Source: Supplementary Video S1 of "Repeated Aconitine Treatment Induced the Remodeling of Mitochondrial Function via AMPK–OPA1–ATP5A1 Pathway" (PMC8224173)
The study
The authors isolate ventricular heart muscle cells from 1-day-old Wistar rats (NRVMs), limit fibroblast growth with 5-BrdU, and treat the cultures for 7 days with aconitine, a plant alkaloid, or with dopamine (50 µM, positive control drug), refreshing the drug every 24 h. They study contraction and mitochondrial energy metabolism.

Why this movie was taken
It is one of two movies cited where the authors describe the contraction of living cultures with 5 µM aconitine or dopamine. The file has no descriptive caption and the frames shown have no label, so it is unsure whether this is control, aconitine or dopamine. It is a transmitted-light view that looks like phase contrast, with no fluorescent marker described. The picture appears to be one continuous field; the red and cyan horizontal lines over its left part look like a recording artefact, not a stain or second panel. Black side bars are empty. Frame interval, real duration and scale are not given.

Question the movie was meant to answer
What is the contractile behaviour of the cultured cells in this condition, in rate and amplitude?

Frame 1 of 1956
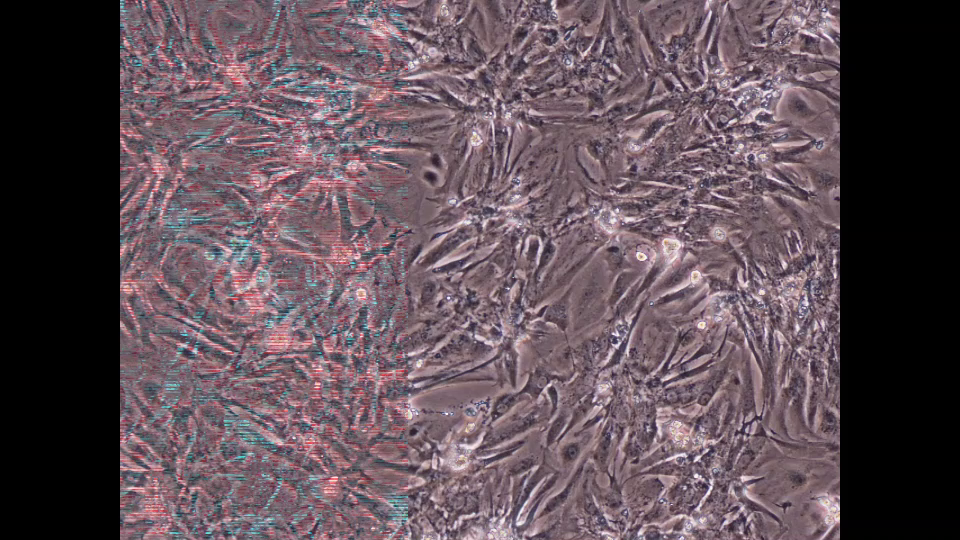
Heart muscle cells from newborn rat ventricles have attached, spread and built a nearly confluent network. Elongated, granular, phase-dense cells, probably mostly cardiomyocytes, gather in knots and radiate outward along one another. Between them lie broad, thin cells with clear nuclei, which may be fibroblasts that escaped 5-BrdU or well-spread myocytes; shape alone cannot settle this.

In such cultures, some myocytes depolarise spontaneously and gap junctions pass the action potential to their neighbours. Calcium entering through L-type channels releases more from the sarcoplasmic reticulum, myofibrils shorten, and SERCA and sodium-calcium exchange clear the calcium, all at a cost in mitochondrial ATP. Dopamine can speed and strengthen this cycle through β-adrenergic cAMP signalling. Aconitine holds sodium channels open, which can load cells with calcium and, depending on dose, strengthen beating or disrupt its rhythm. The movie tests rate and amplitude, but which treatment this field received is unknown.

The layer is largely intact: most cells remain spread and in contact, with only scattered rounded, phase-bright cells, probably dying or loosely attached. One still frame cannot show whether the myocytes are contracted, relaxed or quiescent. The knots, where many cells converge, are where I would look first for shared pulling; line artefacts make motion on the left less trustworthy.

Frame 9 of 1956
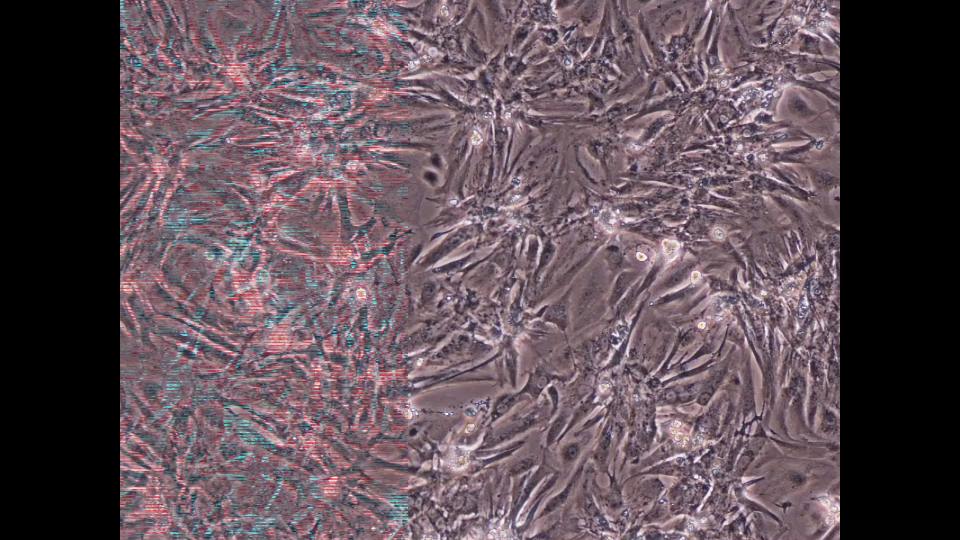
The myocytes contract together across the whole layer, and by this frame they are near peak shortening. At every knot I can follow, the radiating cells draw inward, including the star-shaped one, although the line artefact blurs it. The pull begins within the first few frames. The broad, thin cells between the knots hardly move, so this is shortening at many centres at once and not drift of the dish.

The abrupt, shared onset suits a calcium-triggered twitch: one action potential probably reaches all the clusters, myofibrils shorten together, and the force passes through cell-cell and cell-substrate adhesions. Crawling would be gradual and would not start everywhere at once. The thin cells may be fibroblasts or poorly contracting myocytes acting as a passive load; their stillness cannot say which.

The largest displacements, in the knots, are only about 2–3% of the length of a spindle-shaped cell, probably because adhesions hold the cells to the dish. Relaxation has not been seen yet. A single shortening gives neither rate nor rhythm, and cannot identify the treatment.

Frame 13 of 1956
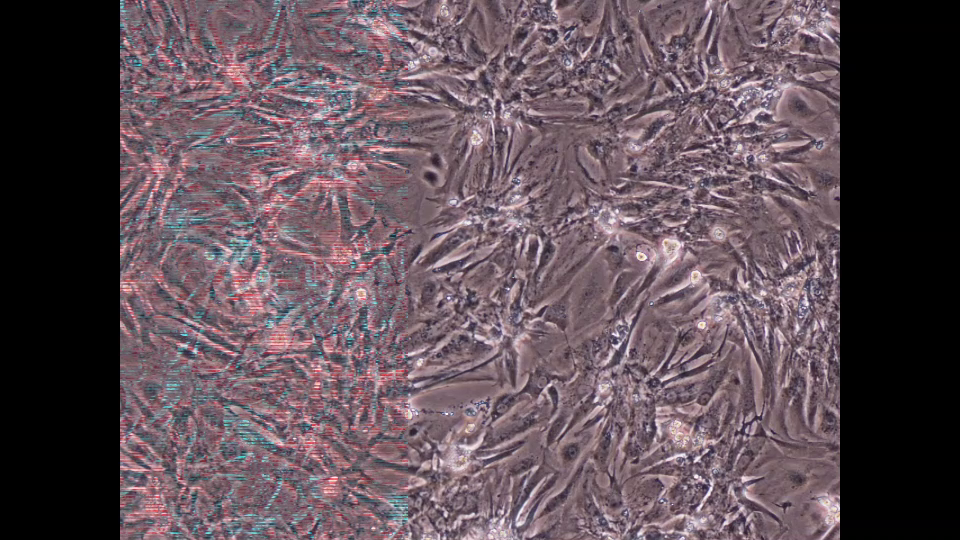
The myocytes are still shortened but are just past their peak, and some have started to let go. The radiating cells remain drawn into the knots, by a little less than four frames ago in most clusters, while the thin cells between them stay in place.

A contraction held for several frames and then fading fits a twitch passing from peak calcium into early relaxation: SERCA and sodium-calcium exchange lower cytosolic calcium, cross-bridges detach, and stretched adhesions and neighbours begin to pull the cells back. If the frames are at video rate, this interval is only a fraction of a second, a plausible duration for the top of a neonatal twitch. The partial release weakens the idea of a lasting contracture, although full return to resting length has still to be seen. All knots carry the same contraction, which supports a shared trigger over separate local pulls. Rate and rhythm remain unmeasured.

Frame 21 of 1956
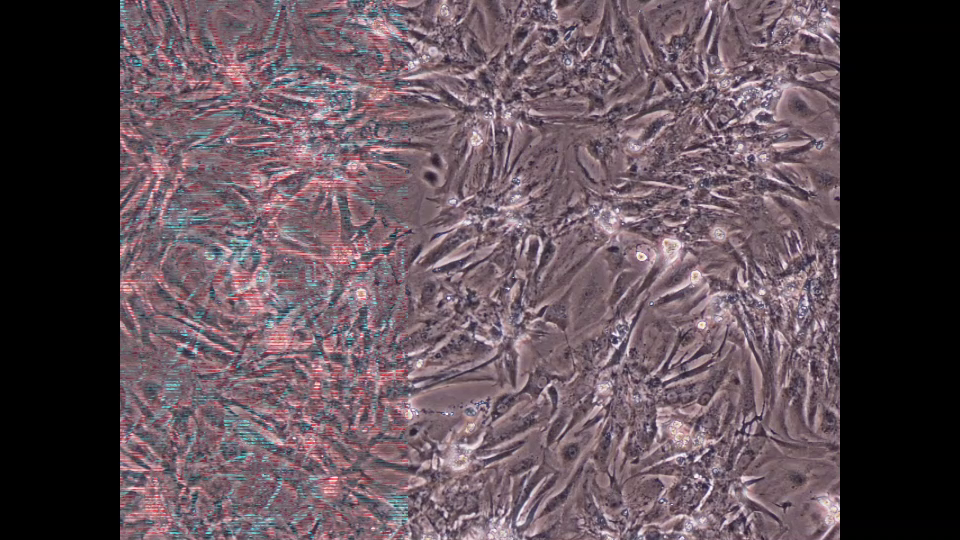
The myocytes have relaxed. Over these eight frames the cells that were drawn into the knots slide back to their resting positions in every cluster, most of the recoil coming in the first four frames, and the layer is then still.

This completes one contraction and release, so the earlier pull was a twitch and not a contracture or a crawling movement. Falling calcium would detach the cross-bridges, and tension stored in adhesions, the cytoskeleton and neighbouring cells would restore length. From first shortening to relaxation the twitch takes roughly 15 frames, about half a second if the movie runs at 30 frames per second, which is reasonable for neonatal rat myocytes. The cells return close to the outlines they had in the first frame, so no shortening is left behind. One beat gives a twitch duration but no rate, and the treatment remains unknown.

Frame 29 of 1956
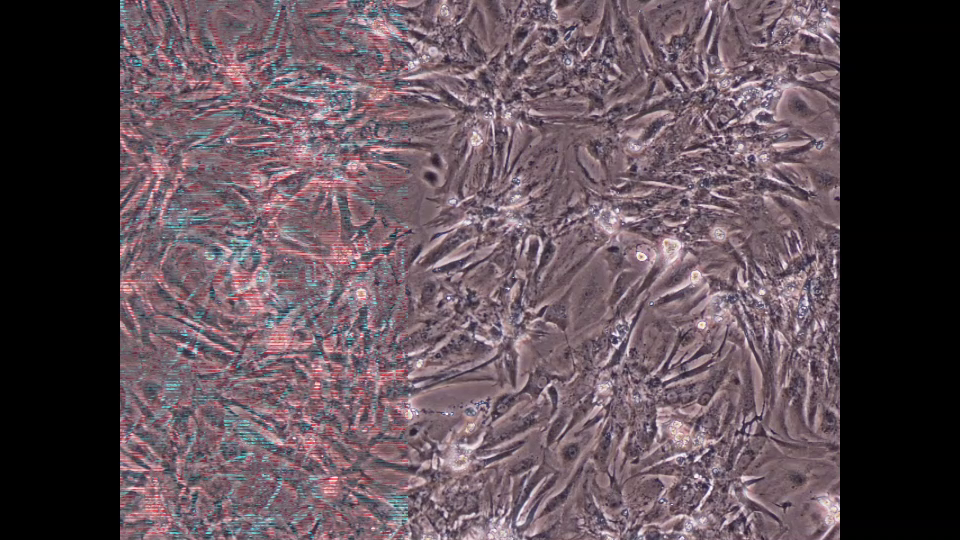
The myocytes rest between beats. Over these eight frames the cells in the knots keep the relaxed length they returned to after the first twitch, and neither active shortening nor passive tugging is evident. Part of this stillness comes from a repeated picture, but the last frames are new and equally quiet.

This fits diastole: the membrane near rest, calcium low and few cross-bridges cycling, while the pacing myocytes drift toward threshold. Contracture would also look still, but it would hold the cells in the shortened positions seen near frame 9, and they are not there. A silent or uncoupled patch is unlikely too, because every cluster took part in that twitch.

At video rate only about one second has been covered, so one full twitch and the pause after it have been seen but no interval between beats. Rate, regularity and treatment stay unknown.

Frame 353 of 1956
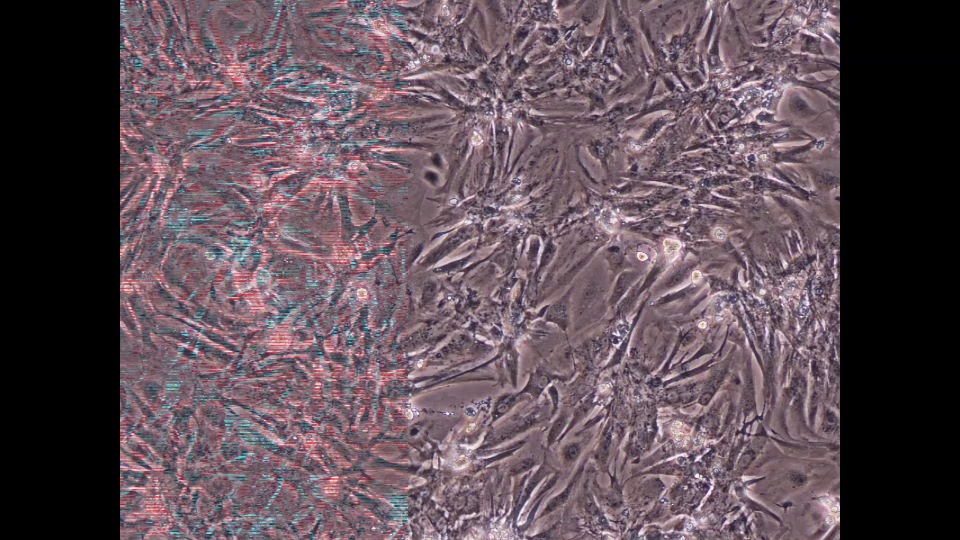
The myocytes are beating repeatedly, and the network they pull on keeps its form. Since frame 29 the clusters have contracted and relaxed ten times. The latest twitch begins near frame 325, peaks near 329, is released by about 337 and is followed by rest to this frame. In each beat the radiating cells draw into their knots and slide back, which suits calcium rising and being cleared and rules out contracture or crawling as the cause.

The beats are about 32 frames apart on average, near 55 per minute at an assumed 30 frames per second. The rhythm is uneven, with intervals from about 24 to 44 frames. All the clusters share each beat within the time resolution, so they probably follow one electrical trigger passed through gap junctions.

The knots, thin cells and scattered rounded cells keep their places and contacts. Relaxation therefore restores length, and adhesions probably limit each pull. The ATP supply is presumably adequate, though it is not measured here. None of this identifies the treatment.

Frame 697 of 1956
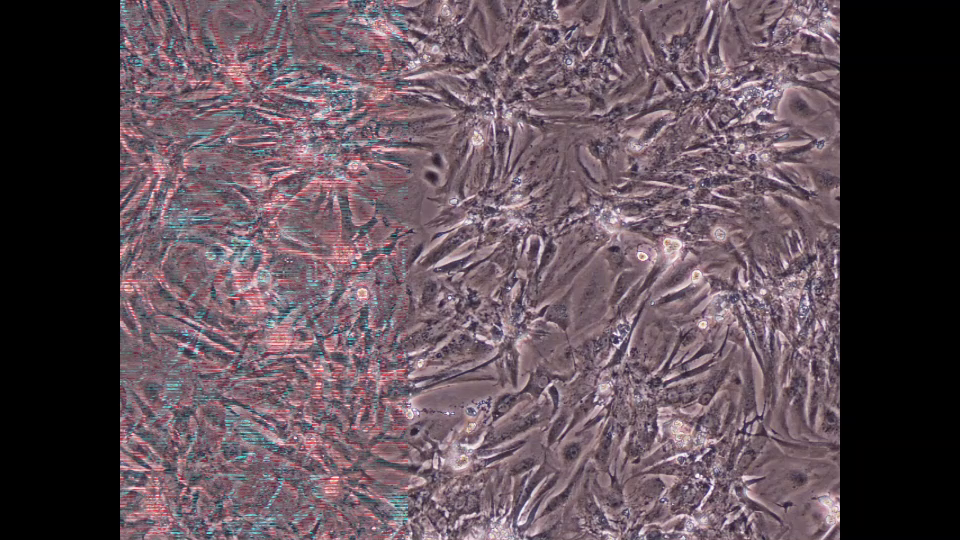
The myocytes keep beating together, and each beat leaves the network as it was. Twelve contractions pass between frames 353 and 697. The latest is clear in every cluster: the radiating cells are drawn in at about frames 681 to 685, have largely recoiled by 689, and are at rest now.

The mean interval is about 29 frames, close to one beat per second at an assumed 30 frames per second, but it ranges from about 20 to 40 frames. The pacing is therefore steady on average and irregular from beat to beat, as competing pacemaker cells or a drifting pacemaker could produce. Separate knots still contract on the same beats, so the irregularity belongs to the shared trigger and not to each cluster alone.

The knots anchor the same radiating cells, the thin cells keep their outlines, and the rounded bright cells have neither clearly multiplied nor come loose. Progressive contracture or widespread rounding, as severe calcium overload can cause, is not seen. The shortening is small because adhesions probably hold the cells. The treatment is still unidentifiable.

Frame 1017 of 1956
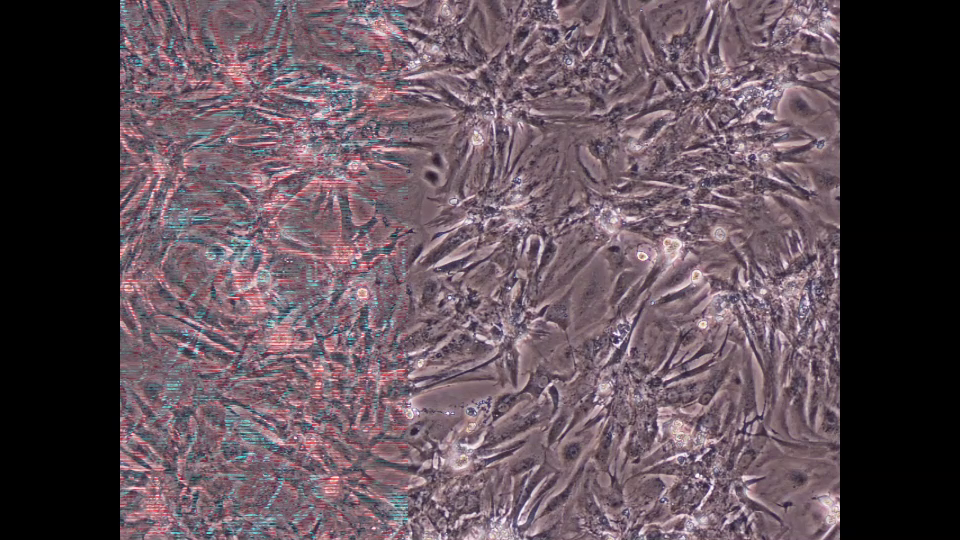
The myocytes contract and relax once more just before this frame, and are now back at rest. Shortening in the knots starts near frame 1001, peaks at about 1005 and is released by 1013. One of the knots holds its contraction slightly longer than the others in this beat.

Eleven beats have passed since frame 697, about 30 frames apart on average. Near frame 833 one beat comes early, only about 16 frames after its predecessor, and is followed by a pause of about 40 frames. An early beat and a pause in every cluster suggest a premature excitation that spread through the whole coupled network, perhaps from a second pacemaker or a triggered depolarisation; transmitted light cannot separate these.

The layer keeps its resting architecture. The knots, their radiating cells and the thin cells have the same outlines and contacts, so the force of each beat is balanced by adhesions and fully released. Visible shortening is small, as expected for well-attached cells on a stiff dish, but it is definite. The treatment cannot be read from it.

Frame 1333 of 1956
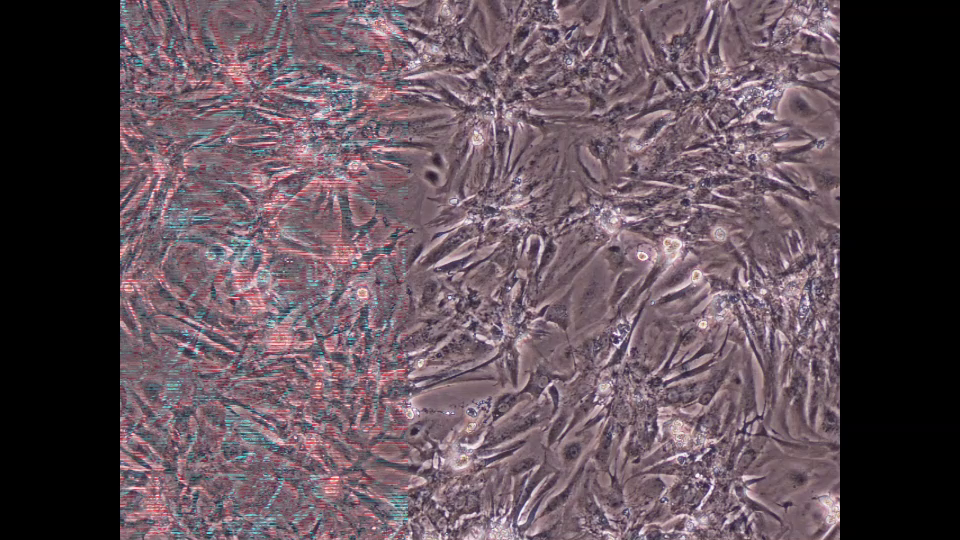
The myocytes beat again within this sample: they shorten abruptly between frames 1309 and 1313, stay drawn into their knots to about 1317, and are relaxed by 1325. The thin cells between the knots barely follow. This fast rise, short plateau and release fit a calcium transient and its removal.

Ten beats have passed since frame 1017, about 32 frames apart and ranging from about 24 to 36, a little more even than before. The pull in the knots is about as large as it was early in the movie, so there is no sign of fading calcium release, exhausted ATP supply or growing stiffness over this time. Between beats the cells return to the same resting length, which argues against progressive calcium overload during the recording.

At an assumed 30 frames per second, though, 1,333 frames cover only about 45 seconds of a culture that may have had seven days of drug. Slow damage or metabolic adaptation would not show on this scale, and the treatment is still unknown.

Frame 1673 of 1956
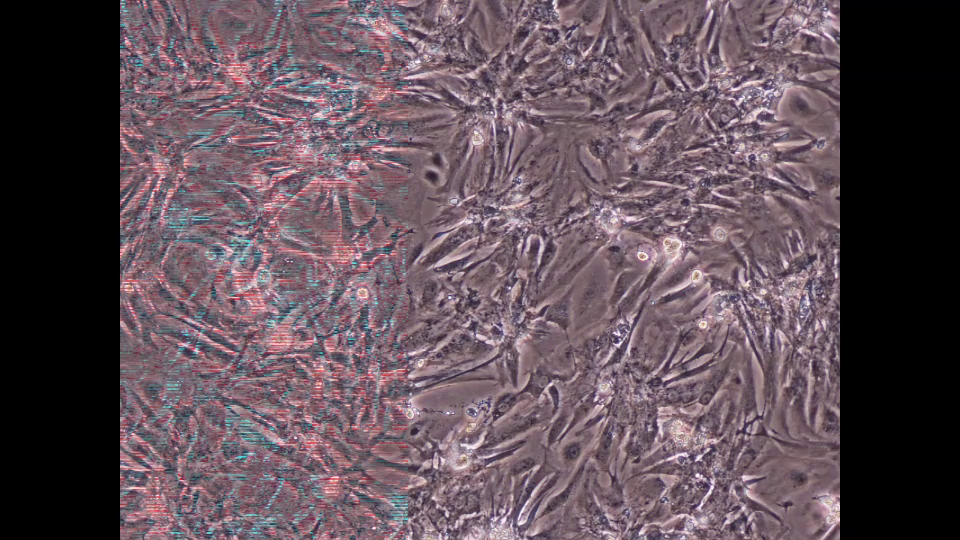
The myocytes have just finished another shared beat, drawn into their knots at about frames 1661 to 1665 and recoiled by 1669, and are now at rest. Twelve beats have passed since frame 1333, about 29 frames apart on average.

The rhythm is uneven here. Between about frames 1501 and 1565 three intervals in a row shorten to about 20 to 24 frames, and in some clusters the pull weakens slightly during this run, then recovers when the pauses lengthen. Less time for calcium release to recover could explain a smaller twitch after a short interval, but calcium is not measured and other clusters show no such weakening. All clusters share the run, so it probably reflects faster pacing of the whole network.

The time scale is also informative. Spread fibroblast-like cells usually extend and withdraw their edges over minutes to hours, yet none here has visibly moved its edge since the start. The recording therefore probably spans a minute or so near real time, so the lack of new rounding says little about slow drug toxicity. Treatment remains undetermined.

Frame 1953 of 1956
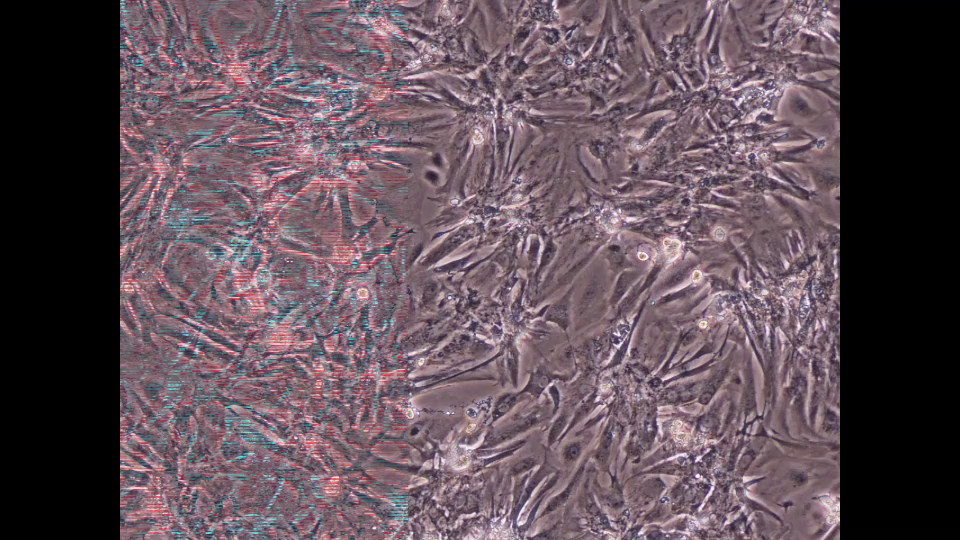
The myocytes contract once more as the recording ends. The previous beat, at about frames 1917 to 1921, has relaxed by 1929, and the layer then rests to 1949. By 1953 the converging cells in all the knots have been drawn inward, and the centres of at least two have brightened slightly as the cells bunch and thicken. The broad, thin cells stay almost still, so whole-dish drift or refocusing is unlikely.

The abrupt change after rest suits calcium release reaching coupled cells together, though gap-junction spread is inferred. The pull is as large as in earlier beats, so neither contraction strength nor coordination has visibly run down.

Nine beats start between frame 1673 and the end, about 34 frames apart and ranging from about 24 to 40, slightly slower than just before. The recording stops before this last beat relaxes, but every earlier one did. The layer keeps its contacts to the end with no lasting contracture. Absolute amplitude and treatment remain undetermined.

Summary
The myocytes beat together throughout the recording. Every cluster I could follow, including the star-shaped one under the line artefact, contracts on the same 65 occasions. The first twitch peaks near frame 9 and is released by frame 21; the last begins at frame 1953, too late to see it relax. In each beat, radiating cells are drawn into their knots for roughly 10 frames and then slide back to rest.

Each beat presumably follows the excitation–contraction cycle described at frame 1: calcium release shortens the myofibrils, and calcium removal lets adhesions and neighbours restore length. The rhythm is uneven, with an early beat and pause near frame 833 and a run of short intervals between frames 1501 and 1565. The layer keeps its contacts and shows no lasting contracture or spreading cell rounding.

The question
The movie largely answers it in relative terms. The culture beats about once every 30 frames, with intervals from about 16 to 44 frames and a standard deviation of about 6. If playback is real time at 30 frames per second, that is about 59 beats per minute, but the frame rate is unconfirmed. The larger displacements in the knots are about 2–3% of a spindle-shaped cell's length and do not decline from start to end. Without a scale, absolute amplitude is unavailable, and displacement is not force. The companion movie's field beats about 1.6 times as often (101 beats, about 19 frames apart) with displacement of similar size. One field each, with neither labelled, cannot identify control, aconitine or dopamine.

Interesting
First, the intervals are irregular by about 20%, more than the sampling error. Competing pacemakers, a shifting origin or triggered activity could cause this. Aconitine induces delayed after-depolarisations and faster beating in human stem-cell-derived cardiomyocytes (PMC5215924), but cultured murine ventricular monolayers also beat irregularly, with short runs, pauses and a shifting origin (PMC9541716). I am sure of the irregularity and unsure of its cause. Voltage imaging in matched control and treated wells would test it.

Second, separate knots share every beat, early ones included, within four frames. One electrical rhythm therefore probably drives the field, although broad, thin cells lie between clusters. If some are fibroblasts they may help, since fibroblast bridges can connect cardiomyocyte networks electrically, with slower conduction as more are added (PMC3123623). I am confident of the synchrony, less of the route. Fast calcium imaging before and after gap-junction block would test it.

Third, the broad, thin cells move only about a fifth as far as the knots. Aligned myocytes may focus force there while thin cells, possibly fibroblasts, act as a passive load or anchor. I am confident of the contrast in motion, less of cell identity. Troponin and vimentin staining after traction-force microscopy of the same field would test it.

